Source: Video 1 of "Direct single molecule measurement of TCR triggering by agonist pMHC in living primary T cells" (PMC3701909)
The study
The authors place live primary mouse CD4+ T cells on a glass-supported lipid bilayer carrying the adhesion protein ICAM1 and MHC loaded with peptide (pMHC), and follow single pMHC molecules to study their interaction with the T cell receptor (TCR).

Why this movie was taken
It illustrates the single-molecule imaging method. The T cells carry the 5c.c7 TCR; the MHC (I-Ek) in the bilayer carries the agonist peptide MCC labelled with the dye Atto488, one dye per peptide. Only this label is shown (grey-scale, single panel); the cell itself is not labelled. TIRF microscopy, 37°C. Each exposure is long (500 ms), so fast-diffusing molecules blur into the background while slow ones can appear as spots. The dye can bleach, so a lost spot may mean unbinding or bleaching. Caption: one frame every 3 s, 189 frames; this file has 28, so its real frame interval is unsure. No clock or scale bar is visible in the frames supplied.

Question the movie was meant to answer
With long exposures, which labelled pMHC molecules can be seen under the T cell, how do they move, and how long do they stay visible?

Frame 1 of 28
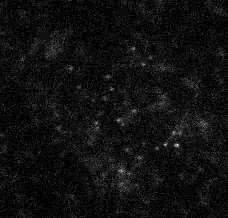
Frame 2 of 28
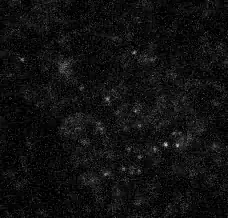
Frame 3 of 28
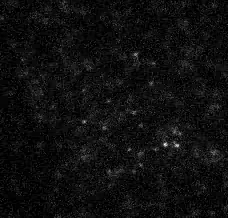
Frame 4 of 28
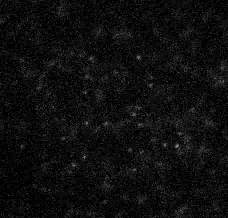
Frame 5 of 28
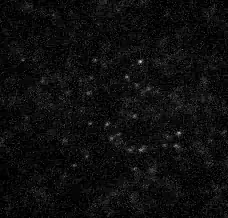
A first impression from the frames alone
The wandering right-hand complex may be a repeatedly occupied site or two fixed neighbours flickering in turn. Seen: in frames 1-3 this place seems to hold two close spots. Later a single spot lies near one home position (about frames 8-13), moves about one spot width outward (about frames 14-16, as also in frames 4-6), and returns by frame 18. It is absent in several frames. After the loss following frame 21, a spot appears at almost the home position again in frame 26. Inference: two adjacent immobile pMHC that go dark at different times would mimic one wandering molecule, which weakens the summary's argument that wandering excludes sticking. Alternatively, the cell has a local capture hot spot, such as a TCR cluster that rebinds pMHC. Real motion of one loosely tethered receptor is the third option.

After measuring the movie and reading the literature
One spot shifts outward and comes back
One spot of labelled antigen under a T cell shifted about four pixels outward and came back; the movie cannot settle whether one molecule moved or two loosely held neighbours lit up in turn, and its later return to the same place is no more than coincidence would give.

The main test did not decide. One spot on the right of a single T-cell contact shifts outward and returns, and this movie cannot say whether one molecule moved or two loosely held neighbours lit up in turn.

What is seen is firm. Two spots lie 5-6 px apart in frames 1-3, in 3 of 3 frames. Only the outer one remains in frames 4-6. A single spot sits near home in frames 8-13, is 4.4 px further out by frame 15, and is home again in frame 18. Frames 22-25 are dark, and frame 26 holds a spot at home again, brighter than 99.7% of random places under the cell. Frame 10 is dim rather than empty.

The first reader warned that two fixed neighbours could mimic wandering. For two rigid sites that fails: the images fit far worse than with one free spot (+499), and rigid pairs implanted in the same frames give at most 130, even with compression. But nothing under a living cell is rigid. Slow comparison spots jitter by 0.17-0.51 px, and implanted pairs with 0.3 px jitter give 225-548, which includes the observed value. A two-state model with 0.68 px jitter describes the positions slightly better than continuous wandering (BIC 53.3 against 55.8), too little to decide. Letting both sites shift together by 0.8 px also removes the difference.

One point still leans to a single molecule. In 14 frames the two places are never clearly lit together. Independent neighbours would do this by chance once in 364 if frames were independent, but about once in 12 if dark spells come in blocks. I therefore give one molecule moving or hopping about 55%, two jittering neighbours about 30%. Frames 1-8 do involve two molecules, so the reader was right that one identity cannot be carried through them.

The hot-spot idea rests on one return in frame 26, at a site chosen after looking. Over all track ends, 1 of 17 returns here against 0.57 expected (P=0.44) and 7 of 57 in Video 3 against 4.91 (P=0.21). This is no support, not proof of absence; dye blinking could also explain the gap.

The outward trip was found in 1 of 6 long tracks here and in no clear case among 41 in Video 3, which uses another TCR and dye. The paper does not report it; it simulates rebinding inside clusters (Fig 6) and saw no clear TCR clusters (Fig 2). Outward, turning TCR clusters are known in primary T cells and linked to actin waves. The cause here is untested: labelled TCR and actin, and the original 189 frames, are needed.

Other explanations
1. Two neighbouring pMHC, loosely held, lit in turn: about 30% for frames 8-21. For: two spots coexist in frames 1-3 (3 of 3), then outer only, then home only; two-state BIC slightly better; jittered implants match. Against: needed jitter 0.68 px is above the 0.17-0.51 of four comparison stretches by second differences (detrended scatter 0.22-0.83 overlaps it); never both lit in 14 frames; the late outer spot lies 2.6-3 px in y from the early one, though home also shifted by about 1.6 px.
2. Two rigid stuck pMHC: about 3%.
3. Local capture hot spot for frame 26: about 10%. For: 4 dark frames, then a return within about 1.5 px; chance at this named site about 1% or less. Against: the site was chosen after looking; 1 of 17 track ends returns against 0.57 expected, P=0.44. The test catches this return but has little power.
4. Dye blinking for frames 22-25: not separable.
5. Drift about 5%; noise or compression alone about 2%.
For frames 1-8 two molecules were present, so identity cannot be carried through the frame-7 gap.

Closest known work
Nearest: PMC12936205 (opened, passages). In primary T cells on bilayers about 40% of motile TCR clusters move net outward with actin waves, and analysis implies they can rapidly switch direction. Same: outward motion and turning in primary cells. Differs: anti-CD3 clusters, not single pMHC. What is left as new is only a possible single-pMHC example, one spot in one cell.
PMC9718779 (opened, passages): same single-pMHC method; rebinding only in a simulation, stuck pMHC below 1%; no site re-use in those passages.
PMC6033938 (opened, passages): first binding favours more within nanoclusters; soluble oligomers.
PMC3989030 (abstract opening only): induced rebinding model.
PMC12354883, PMC2912367 (word searches): nothing matching.

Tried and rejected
Rejected: two rigid sites; three rigid sites, +202. Not rejected: two sites with jitter. My first claim that +499 favours a moving molecule at 75% is withdrawn, because jittered implants reach the same value. Excess returns: none found in either movie, low power. Shared drift: not supported on the return leg. Repeated frames: none, successive frames differ. Mean brightness falls 15.9 to 8.3, so per-frame noise units were used. Jittered and compressed implants: 9 runs per condition; the JPEG setting is a guess at the real codec.

